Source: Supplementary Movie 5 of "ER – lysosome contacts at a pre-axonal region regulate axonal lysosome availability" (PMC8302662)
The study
The authors use cultured rat hippocampal neurons, change the shape or position of the ER, and ask what this does to late endosomes and lysosomes (together called lysosomes here).

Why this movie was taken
It compares live cell bodies (somas) with and without knockdown of RTN4 and DP1, two proteins that shape ER tubules; the knockdown is meant to reduce tubules. Top row: control neuron (empty pSuper plasmid). Bottom row: neuron with shRNAs against RTN4 plus DP1. Related still images are from neurons transfected on day 3 in culture and viewed on day 7. Left column: LAMP1-GFP, a marker of late endosomes and lysosomes, in inverted grey (dark is signal). Right column: LAMP1 in green with a fill that shows the cell's outline (cell interior black, outside white); the right panels look the same in the first and last frames and may be stills. The ER itself is not labelled. Scale bars 5 µm. No clock is printed; similar soma recordings in the paper ran 300 s at one frame per second, but this is not confirmed for this file.

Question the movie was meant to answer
What do LAMP1-positive organelles in the soma look like, and how do they behave over time, in control and knockdown neurons?

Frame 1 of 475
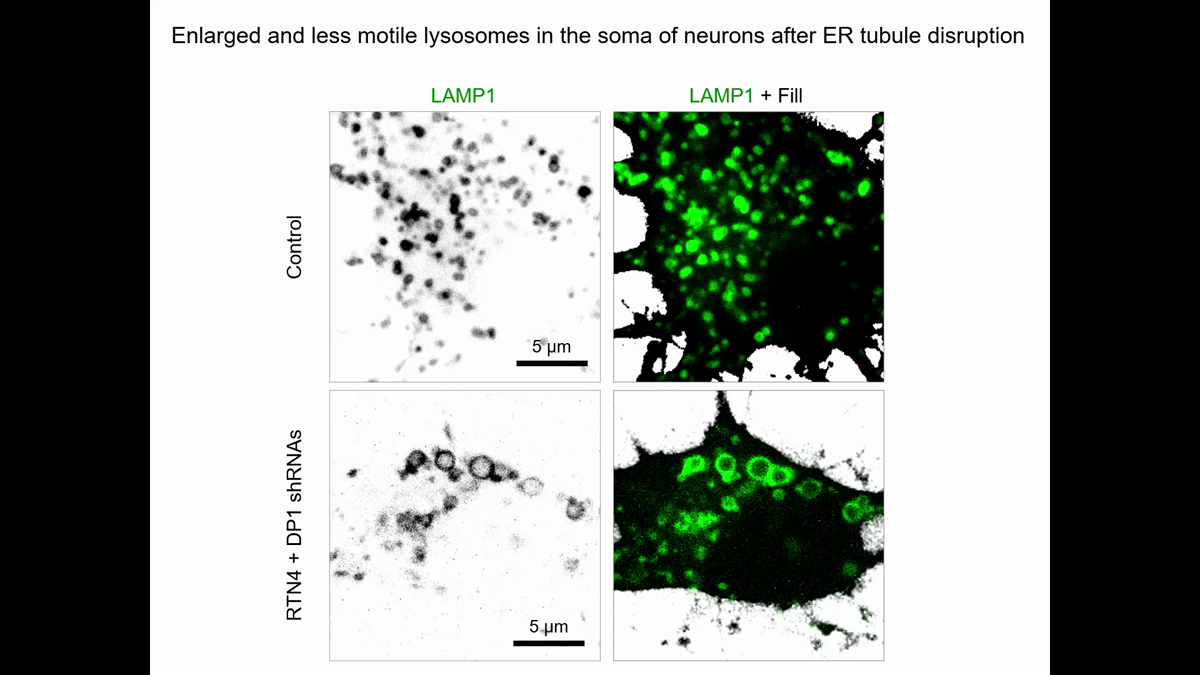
The neuronal soma keeps a pool of late endosomes and lysosomes that receive endocytic and autophagic cargo, fuse and divide, and ride microtubules on dynein and kinesins, some of them leaving for axon and dendrites. In other work, ER tubules touch these organelles and mark where endosomes divide. RTN4 and DP1 insert hairpins that curve ER membrane into tubules, so depleting both tests whether tubules help set lysosome size and movement.

The control soma holds well over a hundred small LAMP1 organelles, mostly about 0.5–0.8 µm, densest beside a large LAMP1-free area that is probably the nucleus. Most look solid because their lumen is near the resolution limit, although a few show a paler centre.

The knockdown neuron already differs: it has fewer distinct organelles, and several have swollen into rings 1–2 µm wide, with LAMP1 in the limiting membrane around an unlabelled lumen. These line the narrow cytoplasm between the probable nucleus and the cell edge, while smaller organelles cluster on the nucleus's other side. Failed fission could produce this, but so could excess fusion or osmotic swelling. The ER is unseen, only one cell represents each condition, and motility cannot be judged yet.

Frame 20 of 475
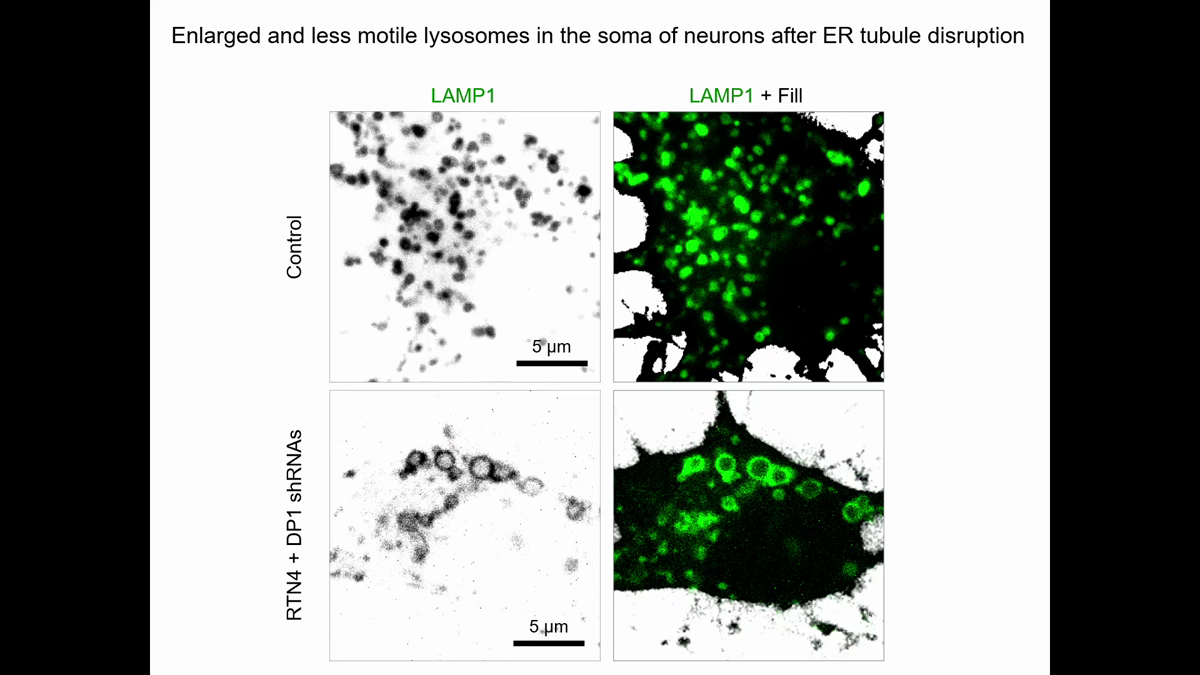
Almost no recorded time separates these two views, because the first image is held and only one new image follows it, so stillness here says little about motility. Nearly every lysosome in both somas keeps its place, as expected of organelles caught within one short step.

In the control neuron, the strongly labelled organelles and the doublet below the dense region are unmoved. An organelle at the lower edge of the dense region already has a curved LAMP1-positive tail leading to a neighbour. It could be a membrane tubule being pulled out, probably by a kinesin or dynein, or a row of small organelles too close to resolve. No division is visible. The whole control pool looks darker by about a quarter in that single step, too abrupt for LAMP1 gain, so focus or display is responsible.

In the knockdown neuron, the swollen rings keep their order, size and position. A thin, curved LAMP1 strand hooks from the clump beside the nucleus to an organelle below it; it is fainter in the first image, so it was probably there already and sharpened by focus. This cell can therefore still carry thin LAMP1 extensions.

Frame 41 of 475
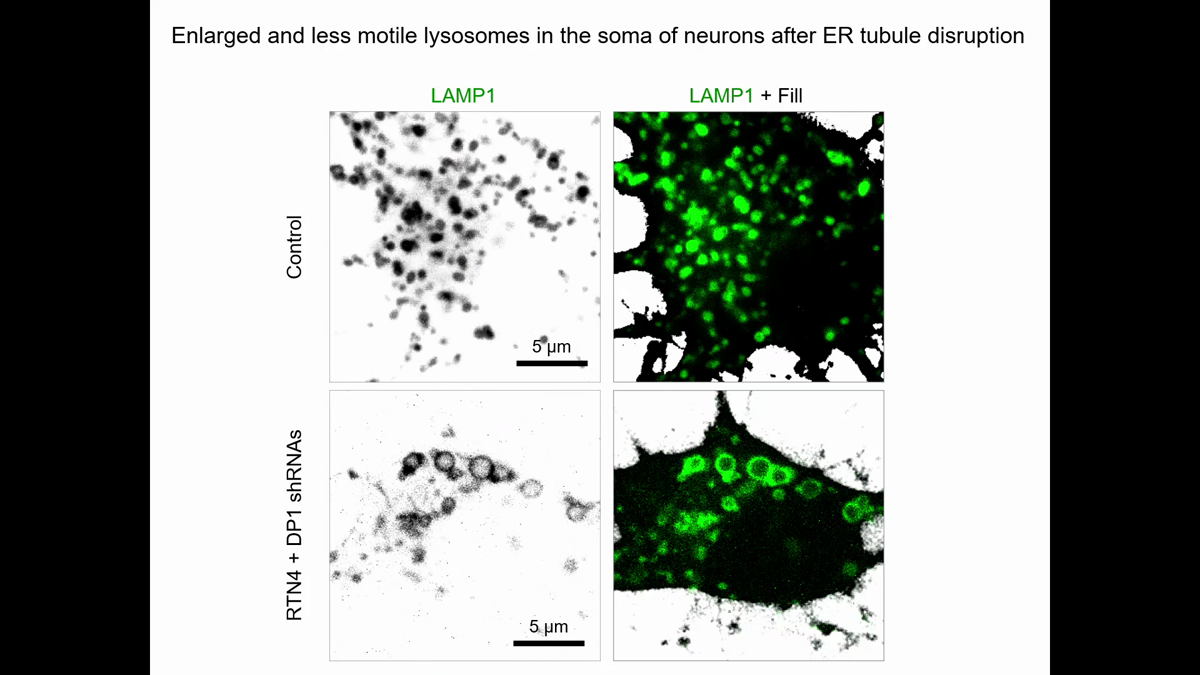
In the control soma, lysosomes keep exchanging neighbours while the pool as a whole stays put, as expected if most are tethered or crowded and a few make short motor-driven runs. Change is clearest in the sparser cytoplasm away from the dense region: small organelles there line up into loose rows, and a compact group beside the probable nucleus stretches into a beaded chain. Such rows suggest shared microtubule tracks, though microtubules are not labelled. The most strongly labelled organelles barely move, and the doublet persists, drawn closer together.

In the knockdown neuron, the swollen rings again keep their order and diameter, with no visible fusion or division. The hooked chain beside the nucleus has separated into clumps, so it was probably a passing alignment or short-lived tubule, not a stable structure. A faint LAMP1 strand now lies nearby, and the ring at the far end of the row has changed shape along one side, perhaps through a small attached organelle. Immobility therefore still follows size, which could reflect drag, confinement or tethering as much as lost ER tubules.

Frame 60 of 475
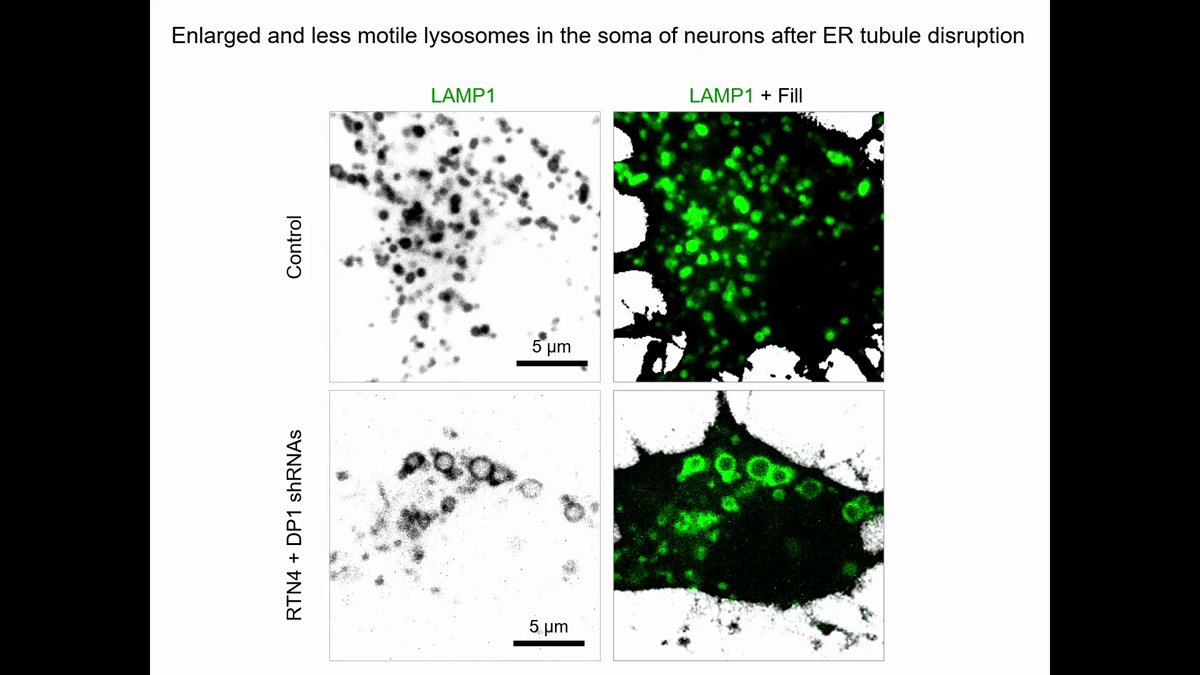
Small lysosomes keep reshuffling in both somas, while the largest organelles act as fixed points. In the control neuron, a dark streak now runs into the most strongly labelled cluster. It could be a tubule or several organelles converging on one track, and neither fusion nor division can be resolved. The beaded chain beside the probable nucleus persists, so that alignment lasts longer than individual neighbour contacts, and small, often elongated organelles rearrange at the sparse lower edge of the pool. The doublet turns slightly but stays together, as if tethered.

In the knockdown neuron, the ring at the far end of the row parts from the LAMP1 material on its outer side, which now lies apart as a small separate organelle. A second piece, on the side facing the row, stays pressed against the rim. The ring's diameter does not change, which favours small organelles docking and undocking over a ring that deforms. The faint strand beside the perinuclear clump is still there, about 1–2 µm long, so it is more than a momentary alignment and may be a thin LAMP1 tubule. The swollen rings thus still meet mobile partners, but remain in place themselves.

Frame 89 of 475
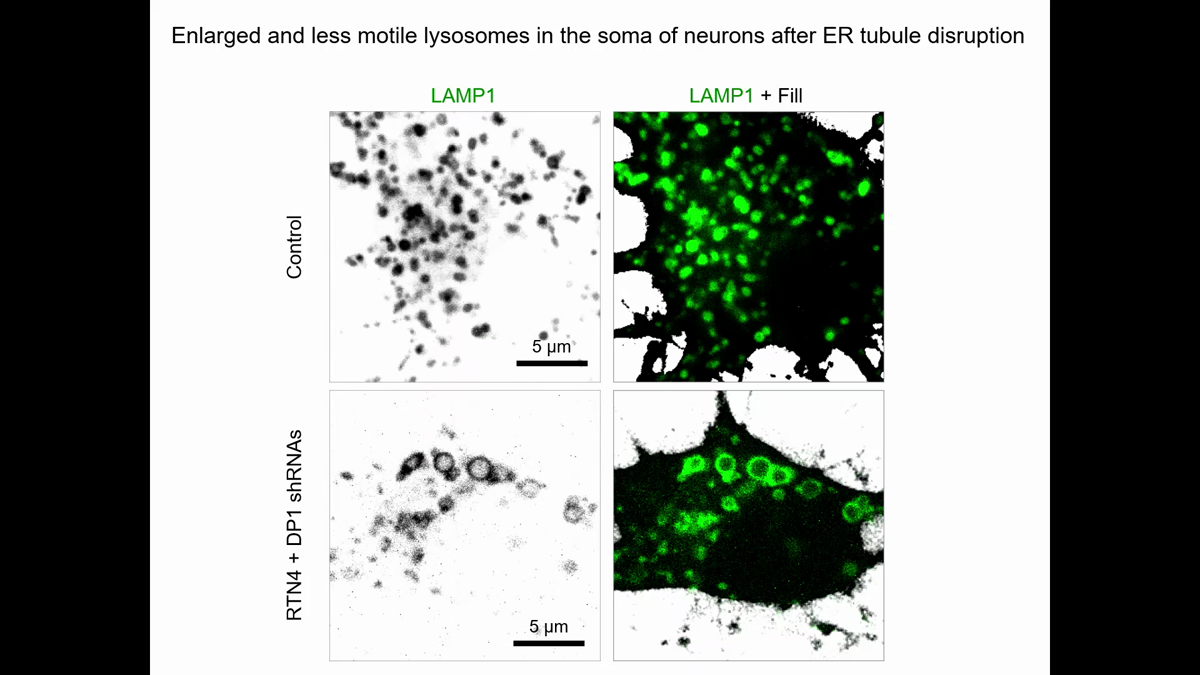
Small control lysosomes keep moving between largely stationary neighbours, and some now take on stretched shapes. Beside the probable nucleus, the beaded chain gives way to a larger organelle with a tapering LAMP1 tail that persists through the latter part of this interval. Its persistence favours a membrane tubule held under motor tension or a stable row on one microtubule, though the two cannot be separated and no scission is resolved. At the sparse lower edge, small organelles become rod-like and realign, and a row of tiny ones appears to one side, probably following shared tracks. The strongly labelled cluster and the doublet stay put.

In the knockdown neuron, the swollen rings still do not travel, but they have company. The material on the far ring's rim resolves by the end into a second, smaller LAMP1 ring, under 1 µm wide, sitting directly on it. Two limiting membranes side by side mean docking rather than completed fusion, although the contact could also be a division that has not finished. The faint strand near the perinuclear clump shortens and fades. The ring touching the largest one loses its clear rim, which slight refocusing could explain.

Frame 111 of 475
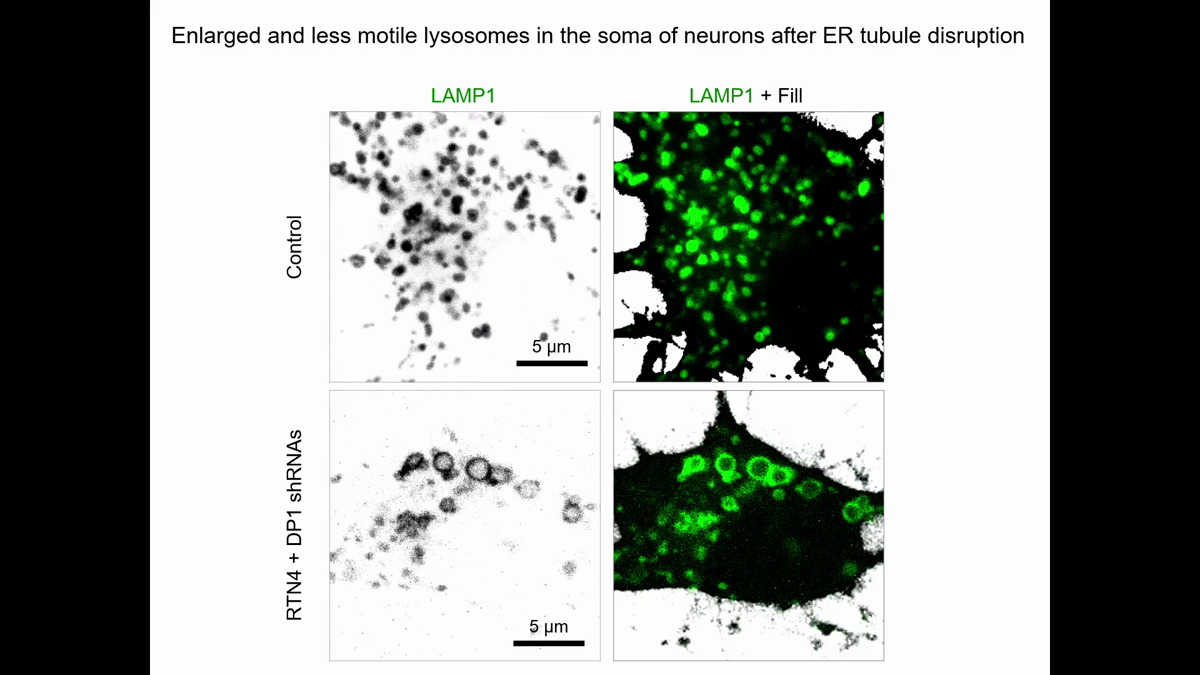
Small control lysosomes go on making and breaking contacts, now even inside the dense region. Just below the strongly labelled cluster, LAMP1 organelles draw into a dark rod about 2 µm long that begins to loosen at the end of the interval. It could be a short-lived tubule or organelles meeting on one track; stable fusion looks unlikely. Nearer the probable nucleus, scattered organelles gather into a compact group that then stretches into a tapered body. The tail noted earlier in that area turns beaded around mid-interval, then looks continuous again by the end. It has therefore outlasted the whole interval, which fits a tubule with swellings or a stable file of organelles on one track. The doublet still holds its place.

In the knockdown neuron, the swollen rings keep their order and size, and the small ring stays docked on the far one. The smaller organelles beside the nucleus draw into a more compact clump, and the ring touching the largest one shows a paler centre again, so its earlier loss was probably focus or passing contact, not collapse.

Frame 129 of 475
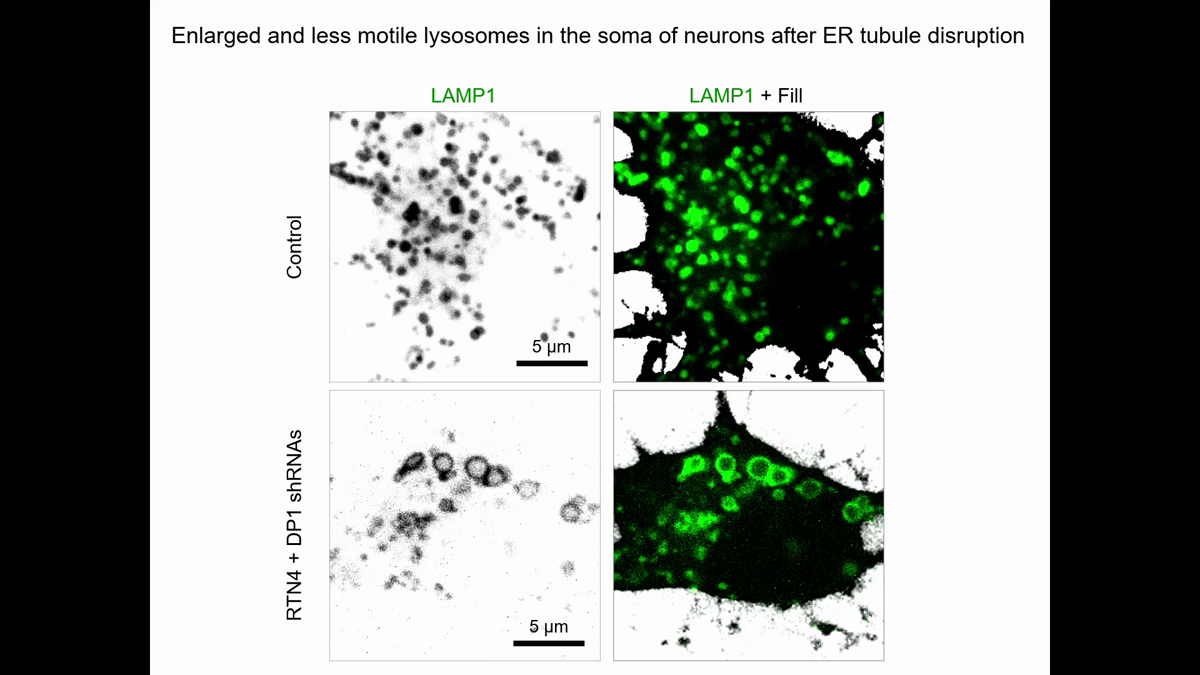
A control lysosome contact that looked tethered turns out to swap partners. Early in the interval the doublet's strongly labelled member lifts away by about 1 µm, while a paler organelle from the other side presses against the larger one that stays; by the end a pair stands there again, but not the same pair. The departed member dims and is lost among its neighbours. The stationary organelle, not the pairing, is the lasting feature, so it probably sits where passing organelles are caught.

Elsewhere the pool keeps regrouping. At the sparse lower tip, small organelles form an uneven ring about 1 µm across, either several organelles around a gap or one larger, paler-centred lysosome in focus. Beside the probable nucleus, a compact group loosens into separate organelles, so it was contact rather than fusion, while organelles at the opposite edge of the pool draw into a nearly continuous row.

In the knockdown neuron, the small ring docked on the far one slides roughly 30° along its rim without letting go, so the contact is lasting but not fixed. The ring touching the largest one regains a sharp rim and clear lumen, strengthening the focus explanation for its earlier fading. The swollen rings keep their order and nearly their positions.

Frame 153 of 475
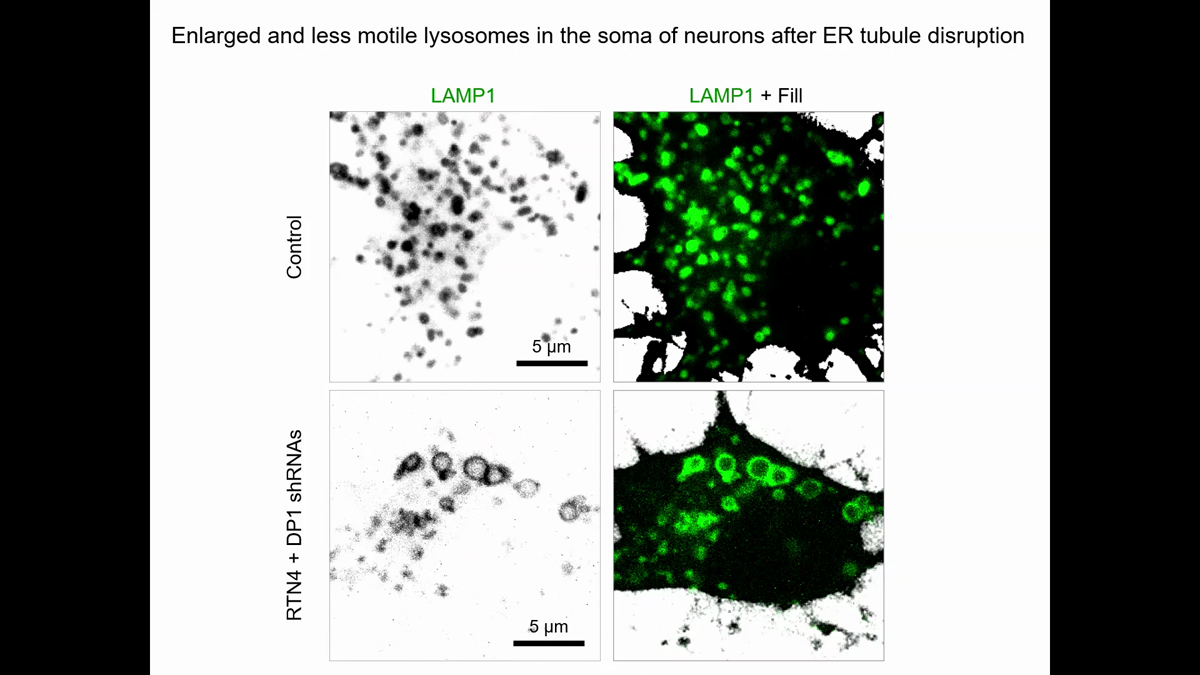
Small control lysosomes keep meeting and parting without visible fusion. At the sparse lower tip, the uneven ring breaks up early in the interval into separate small organelles that then spread and realign. This favours a passing arrangement around a gap over one swollen lysosome, so that ring is poor evidence for enlarged lysosomes in the control cell. Just below the strongly labelled cluster, organelles gather over the second half of the interval into a dark, beaded row, close to where the earlier rod formed and loosened. Repeated gathering there suggests a busy microtubule crossing or a crowded pocket, although neither is labelled. The doublet, with its new partner, swings to side by side while its larger member keeps its spot.

In the knockdown neuron, small organelles below the perinuclear clump separate and shift slightly, while the swollen rings keep their order and size. A second small organelle comes up against the far ring beside the one already docked, which stays attached. The far ring itself does not move toward them, so its partners come to it.

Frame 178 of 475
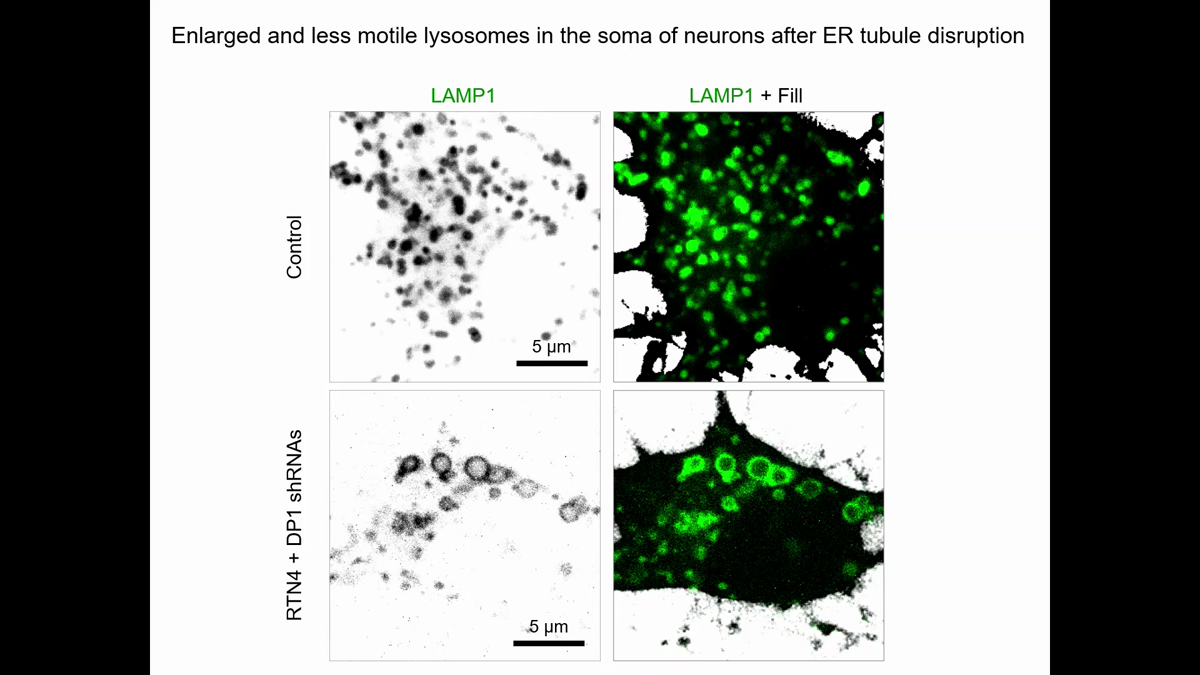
Small control lysosomes keep forming and dissolving linear arrays while the pool's anchored members stay put, as expected of short motor-driven runs through crowded cytoplasm. The beaded row below the strongly labelled cluster loosens into distinct organelles, so gathering there is again reversible and probably did not involve fusion. Above the dense region, LAMP1 organelles merge into a nearly straight, tapered rod about 2.4 µm long. It is smooth for much of the interval, and only starts to look beaded at the end. The smooth phase suits a membrane tubule stretched along a microtubule, but a tight file of organelles would look alike. A small rod-shaped lysosome settles near the doublet, which stands upright again on its spot.

In the knockdown neuron, the swollen rings keep their order, size and nearly their positions, and both small organelles stay docked on the far ring. A small ring-like organelle becomes distinct just beneath the row late in the interval, probably rising into focus. The ring touching the largest one loses its crisp rim again, consistent with focus. The contrast in mobility persists, but one cell cannot separate the effect of organelle size from that of missing ER tubules.

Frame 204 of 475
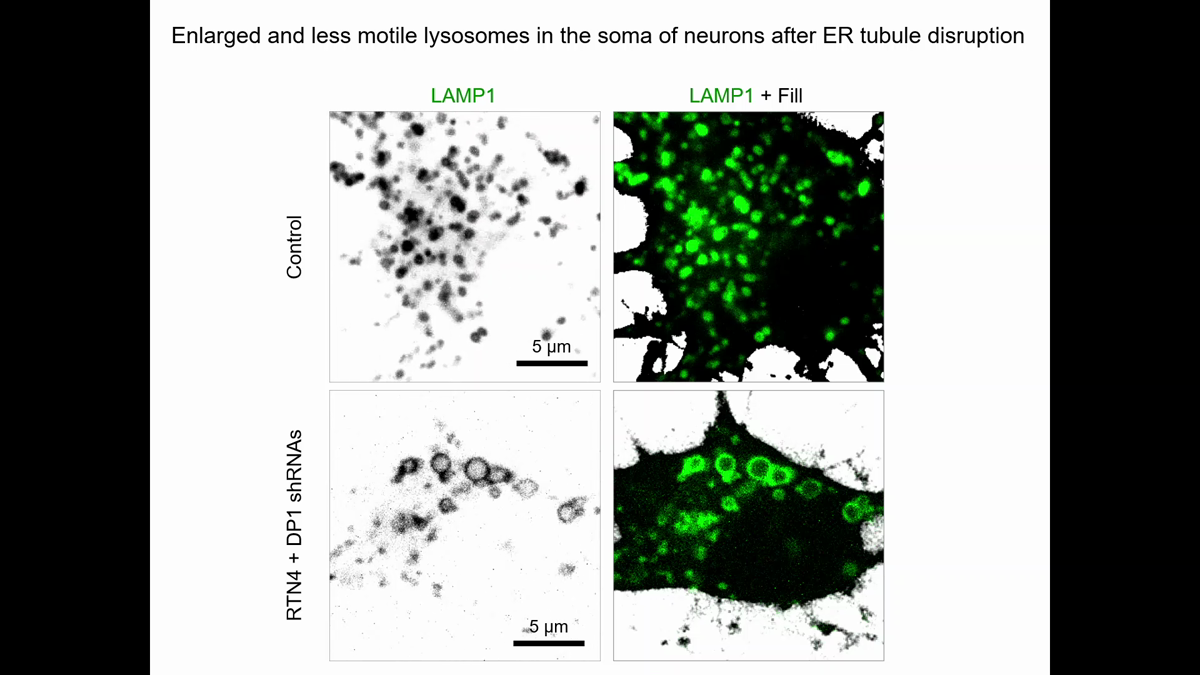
Small control lysosomes are moving mainly at the thin end of the pool. There, scattered organelles stretch and fall into loose oblique rows that reach away from the dense region, as expected if several use nearby microtubules. Just above them, a larger lysosome shows a tapering LAMP1 extension again: a similar one, weaker at the start of this interval, strengthens early on and stays to the end. Its return along the same line is compatible with a membrane tubule drawn out repeatedly on one track, although small organelles lined up against the larger one would look similar, and no scission is resolved. Near the probable nucleus, a small group briefly forms a curved body and then separates again, another reversible contact. The doublet tilts back toward side by side, still on its spot.

In the knockdown neuron, the perinuclear clump loses its outlying material and becomes more compact. Two small organelles remain docked on the far ring with little change in position. The swollen rings neither travel, fuse nor divide. Their paler rims are more likely focus or bleaching than LAMP1 loss.

